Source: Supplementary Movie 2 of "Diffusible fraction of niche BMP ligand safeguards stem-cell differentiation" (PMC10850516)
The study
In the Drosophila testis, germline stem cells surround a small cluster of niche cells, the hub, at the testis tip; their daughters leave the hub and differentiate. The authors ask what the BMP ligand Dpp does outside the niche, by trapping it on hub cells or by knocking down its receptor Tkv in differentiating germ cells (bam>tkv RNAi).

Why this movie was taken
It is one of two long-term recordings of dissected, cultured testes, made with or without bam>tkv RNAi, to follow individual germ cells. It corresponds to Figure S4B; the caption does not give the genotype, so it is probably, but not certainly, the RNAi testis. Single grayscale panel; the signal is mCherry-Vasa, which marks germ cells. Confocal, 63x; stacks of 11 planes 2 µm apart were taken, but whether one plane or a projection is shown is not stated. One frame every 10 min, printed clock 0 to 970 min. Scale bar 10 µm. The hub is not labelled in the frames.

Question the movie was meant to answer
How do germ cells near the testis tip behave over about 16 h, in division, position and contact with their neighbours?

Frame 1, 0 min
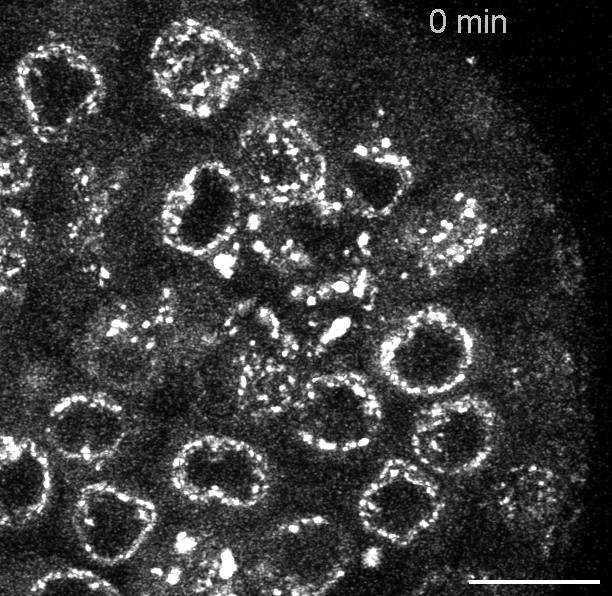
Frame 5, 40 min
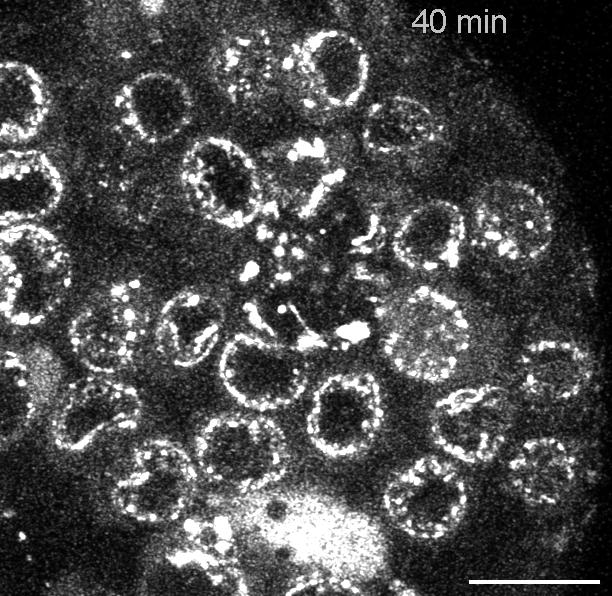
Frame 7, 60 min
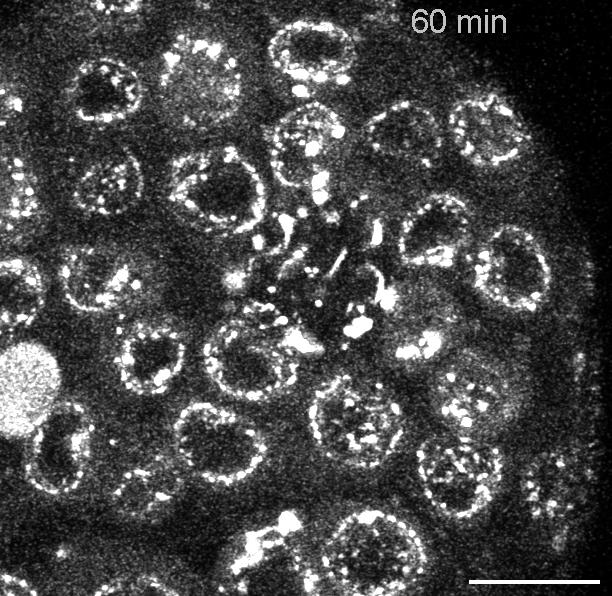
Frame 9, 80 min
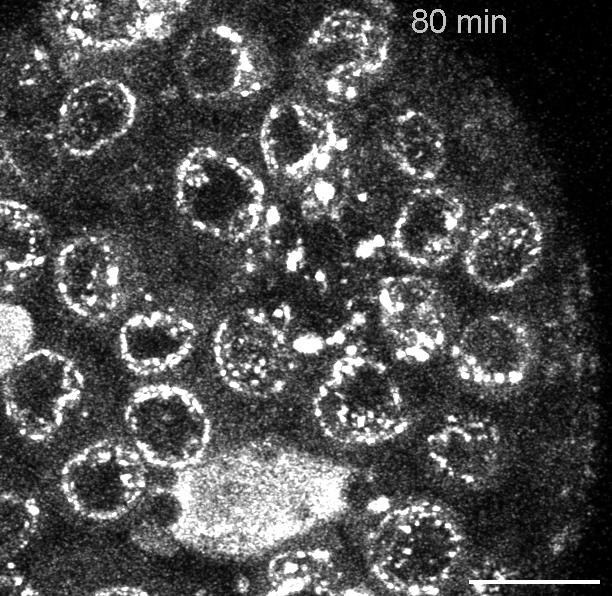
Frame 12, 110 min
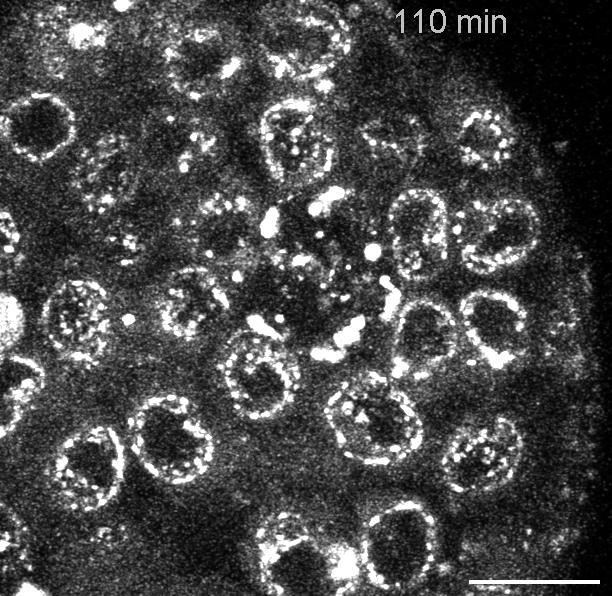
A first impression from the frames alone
Germ-cell Vasa collects in large bodies along the hub border that reshape but never leave it. Seen: bodies much brighter and larger than perinuclear granules border the presumed hub throughout. They are mixed strands, plates and clumps early (0-230 min), mostly compact spheres around 240-500 min, and rows along the border from about 550 min. By 940-970 min they nearly outline the whole hub. A row on the far-edge side stays even when no nucleus lies directly behind it (580-630 min). Known: nuage is normally perinuclear, and hub cells do not express Vasa. Inference: this may be a separate pool held at the germ cell-hub contact (for example by the adherens-junction or centrosome side of the stem cell), or germ-cell material taken up by the hub and kept bright by acid-stable mCherry. The rounding and stretching suggest soft, possibly liquid-like material, but tilt could add to it.

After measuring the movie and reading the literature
Bright niche bodies are probably not Vasa stores
In one filmed fly testis, large bright bodies stay in the outer part of the niche for 16 hours, but the control testis has them too and untagged niches in the same paper show similar though smaller glowing dots, so the germ-cell protein Vasa need not be what is seen.

The test that would settle this finding cannot be run here: there is no untagged testis filmed in the mCherry channel and no marker for hub membranes or lysosomes. What follows rests on one testis.

The hub is a knot of somatic niche cells, dark when germ cells alone carry mCherry-Vasa. Here it is studded with large saturated bodies that last 16 h. The outer hub zone holds 8.5-10.1 per frame, more than any of eight equal control rings in every quarter of the movie, although the early margin is small (9.2 against 8.7) and their total area falls from 13.1 to 8.3 um2. They are tied to the hub: their angular pattern correlates 0.44 after an hour, against at most 0.22 in the controls, and they stay sharp in time averages in which nuclei blur.

Other parts of the description fail. The bodies do not progressively outline the hub; coverage peaks in frame 16 and shows no rise. They are not confined to the border, since a body near the hub centre appears in 58 of 98 frames. Late in the movie 132 of 194 body observations have darker tissue on both sides, which favours the hub over germ cells; early only 59 of 178 do, so the early position is open. The authors' hub outline encloses them. The shape sequence is weak, and saturation bars any claim of fluidity.

That the bodies are a Vasa store is an assumption. The paper's untagged wild-type hub has bright puncta, some at its edge, and the text says autofluorescence is often seen there. Similar granules appear with four Dpp tags. The control Vasa-mCherry testis has the bodies at 12 of 12 printed times, so the RNAi is not needed. Fixed anti-Vasa images show no conspicuous hub bodies, but are too coarse to be decisive. Against me, the untagged puncta are fewer and look smaller, and were taken at green-tag settings.

The size gap keeps a rival alive. Tkv-mCherry made by stem cells ends in hub lysosomes (PMC7769618); Vasa-mCherry might follow. That route is shown for receptors, and the movie shows no transfer. A Vasa pool at the stem cell's contact face is less likely because of the central body and the lack of movement with nuclei.

I put autofluorescent hub granules at about 50%, ingested germ-cell mCherry at 25% and a contact pool at 15%. The location and persistence are seen; the cause is inferred. What is new is only that such bodies keep their places for 16 h in one hub.

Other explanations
1. Germ-cell mCherry-Vasa, or its mCherry remnant, taken up into hub lysosomes: about 25%. For: GSC-made Tkv-mCherry ends in hub lysosomes (PMC7769618); position as above; bodies larger than untagged puncta. Against: shown for receptors, and dependent on Tkv ubiquitination; no transfer event was seen. Can coexist with the best explanation.

2. A real Vasa pool on the germ-cell side of the contact: about 15%. For: ring layout; early strands near GSC nuclei; two thirds of early bodies are not dark on both sides. Against: central body, late dark gap, no co-movement with nuclei, no conspicuous anti-Vasa bodies.

3. Leaky transgene expression in hub cells: about 5%. No evidence; diffuse signal in the hub is below its surroundings in most blocks.

4. Focus, tilt and saturation producing the shape sequence: about 50% as a contributor. They do not explain the bodies' existence.

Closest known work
PMC10850516 (source, opened): autofluorescent hub puncta in untagged testes and tagged hub puncta; same place, similar look; differs in channel, smaller size, no time course.
PMC7769618 (opened, passages): nearest for the uptake rival; GSC-made Tkv-mCherry in hub lysosomes and high testis background; differs because the cargo is a membrane receptor.
PMC9205596 (opened, passages): cyst cells engulf germ cells and Vasa fades; different cell type.
PMC11341464 (opened, passages): Vasa as perinuclear nuage in testis germ cells; no hub-contact pool in the passages read.
PMC10412688 (abstract only): nuage assembly; not about the hub.
What is left as new: only that the bodies keep their places in one hub for 16 h.

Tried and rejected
Progressive outlining of the hub: not supported with a fixed or a relative threshold. RNAi-specific effect: control series has the bodies. Ring and persistence as by-products of the measurement: eight control circles. Frozen or duplicated frames: smallest frame difference 35.6 grey levels. Fluidity: not measurable. My first claim that bodies are dark-flanked was narrowed to the late majority. First body counts used an opening that erases thin strands and were replaced. Searches for Vasa at the hub interface, hub engulfment, hub autofluorescence and leaky vasa expression gave no direct match.

